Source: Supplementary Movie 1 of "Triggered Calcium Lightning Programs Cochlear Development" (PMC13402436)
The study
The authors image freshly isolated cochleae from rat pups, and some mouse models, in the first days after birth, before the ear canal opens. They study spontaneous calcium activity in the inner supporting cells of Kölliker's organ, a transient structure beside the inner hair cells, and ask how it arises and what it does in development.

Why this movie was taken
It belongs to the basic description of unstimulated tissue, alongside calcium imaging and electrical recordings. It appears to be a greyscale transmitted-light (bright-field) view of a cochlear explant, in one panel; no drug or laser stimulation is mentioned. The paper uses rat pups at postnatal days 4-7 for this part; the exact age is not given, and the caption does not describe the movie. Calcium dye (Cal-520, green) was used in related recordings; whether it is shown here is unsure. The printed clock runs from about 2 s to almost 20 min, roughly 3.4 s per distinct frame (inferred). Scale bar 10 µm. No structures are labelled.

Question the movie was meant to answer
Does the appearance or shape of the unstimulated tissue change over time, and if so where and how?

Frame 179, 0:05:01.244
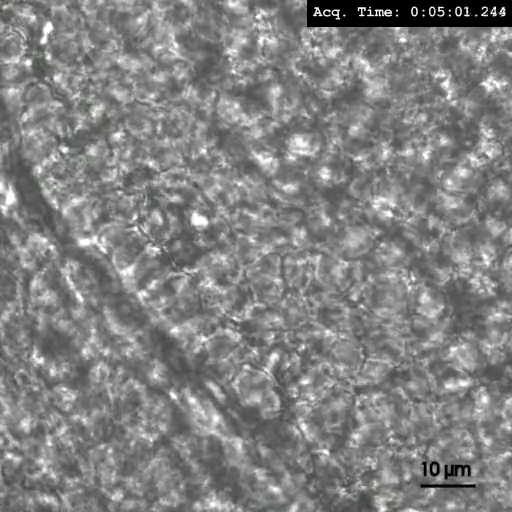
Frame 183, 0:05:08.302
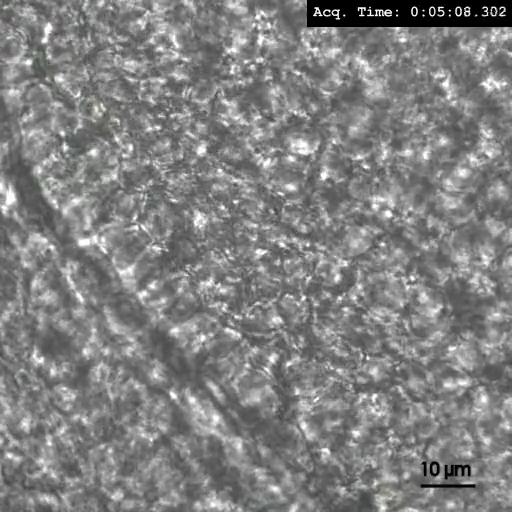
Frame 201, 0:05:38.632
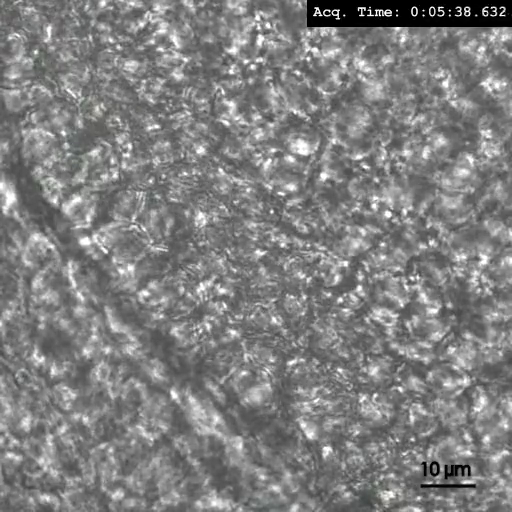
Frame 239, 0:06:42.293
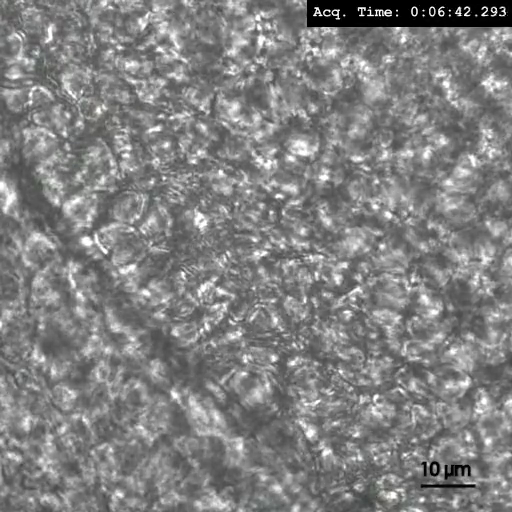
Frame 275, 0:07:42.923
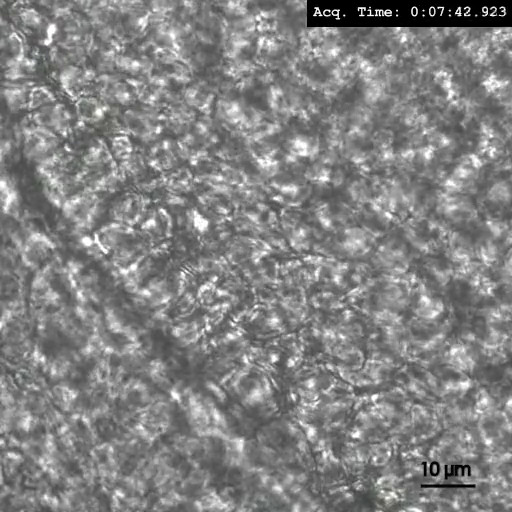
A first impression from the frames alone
Three of four broad crenations begin in the same central area and spread both ways. Seen: at about 5:05, 14:51 and 19:04-19:07, fine fragmentation is first confined to central cells, then reaches the upper edge and lower tissue one or two views later. The 1:19 event instead starts at the band's upper end and runs one way. Established: spontaneous events in this tissue depend on released ATP and purinergic calcium signalling. Inference: a few central cells may be preferred release or low-threshold sites. The small field could mimic this, and views 3-4 s apart make the exact origin uncertain.

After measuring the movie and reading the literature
Repeated central starts of supporting-cell shrinkage, probably chance
In one unstimulated newborn inner-ear explant, three of eight clear waves of texture change, which look like cell shrinkage, start near the middle of the small view and spread both ways, but the other five start elsewhere or enter from an edge, so a special starting site is not shown.

A preferred start site is not supported. The tests that could prove it, faster and wider imaging, longer recordings, and ATP or calcium in the same cells, could not be run here; the scatter test that could be run does not support it once selection is counted.

Before hearing begins, supporting cells of Kölliker's organ release ATP, their calcium rises, ions leave, and the cells lose water and shrink. In transmitted light this is taken to appear as a sudden fine texture. The first reader saw three broad episodes start near the middle of the view and spread both ways.

The episodes are real. Difference maps show local change at frames 181, 529 and 679-681 that reaches both visible ends one or two views later. First-view centroids lie about -10, +4 and -2 to +3 um from field centre along the band. Drift is small and the only field-wide jump, frame 601, is separate. By area these three and the event at frames 47-61 are the four broadest, so 'three of four' is a fair count of broad events.

But five other clear events do not start centrally, so the count is 3 of 8, in one explant. In a field about 97 um wide, an event that starts near the middle also fills more of it. Two of the three are already 70-90 um long when first seen, so their start cells are unknown. Only the third is caught small, and that first patch lies about 13 um nearer the dark line than the other centroids.

Chance is a sufficient account. Three random origins would fall this close with probability 0.04 to 0.10; some three of four, 0.13; some three of seven, 0.64. If two-way spread requires a start within an assumed 20 um of centre, 0.28. The uncorrected values, and the large size of the central events, do count against my reading.

In unstimulated calcium movie S2, 46 onsets are not significantly clustered: median nearest neighbour 13.6 um against 12.6 (p 0.73); pairs under 8 um 12 against 8.1 (p 0.11). That test had no planted positive, so it is weak. Three broad S2 episodes begin in different places by eye.

The source describes this movie only as known inflation and contraction. Its hotspot calcium waves near inner hair cells are a radial preference. The figures could not be opened. The nearest paper opened, a review, says such optical events occur at random locations. Nothing shown here is new beyond that. Cause is untested.

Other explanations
(1) A preferred start site through local ATP release or low threshold (about 12-15%). For: centroids within about 14 um; the three are the largest events. Against: checks once selection is counted; the first patch of the third event lies 13 um from the other centroids toward the dark line, so shared cells are not shown; no molecule was measured. (2) Bright-field trace of the source's calcium lightning, centred by a hotspot wave (about 5%). For: elongated stripe parallel to the line in 181 and 529. Against: frames 679-681 imply roughly 8 um/s per end (inference), far below the paper's 70.6 um/s; views 3-4 s apart cannot exclude a brief fast phase; no calcium channel. (3) Focus, drift or splice artefact (under 1%). Against: changes are local, travel, and are weak beyond the dark line; the one global jump is frame 601.

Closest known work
Nearest: PMC4156998 (opened in passages), review: spontaneous morphological changes at 0.034 Hz at random locations along Kölliker's organ, linked to inward currents; calcium waves start in one to four cells and spread radially. Same: local start and spread. Differs: states random sites. What would be left as new is only a recurrent central site, which is not shown here. PMC7015667 (opened in passages): crenation by ATP, P2RY1, calcium stores, TMEM16A and osmotic water loss; same event kind, no fixed site in passages read. PMC11695946 (opened in passages): in vivo calcium waves about 34 um long; no fixed site in passages read. PMC8871368 (opened in passages): TMEM16A and shrinkage. PMC13237392 (word search only): no match for hotspot, random, recurr or crenation. The primary Tritsch papers were not opened.

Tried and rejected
A fixed-threshold segmentation of S2 gave a repeated site at (72,412) with the same 262-pixel footprint; inferred to be a mask island and discarded. A stricter onset script gave no output and was replaced by a check, whose hair-cell boundary was set by eye. That test was not calibrated on planted repeats, and the call budget left no room to do so, so its null is weak. My earlier wording that 'three of four' was merely a selection was too strong: by area those four are the broadest. Figures could not be opened. Searches for recurrent start sites gave no direct hit.

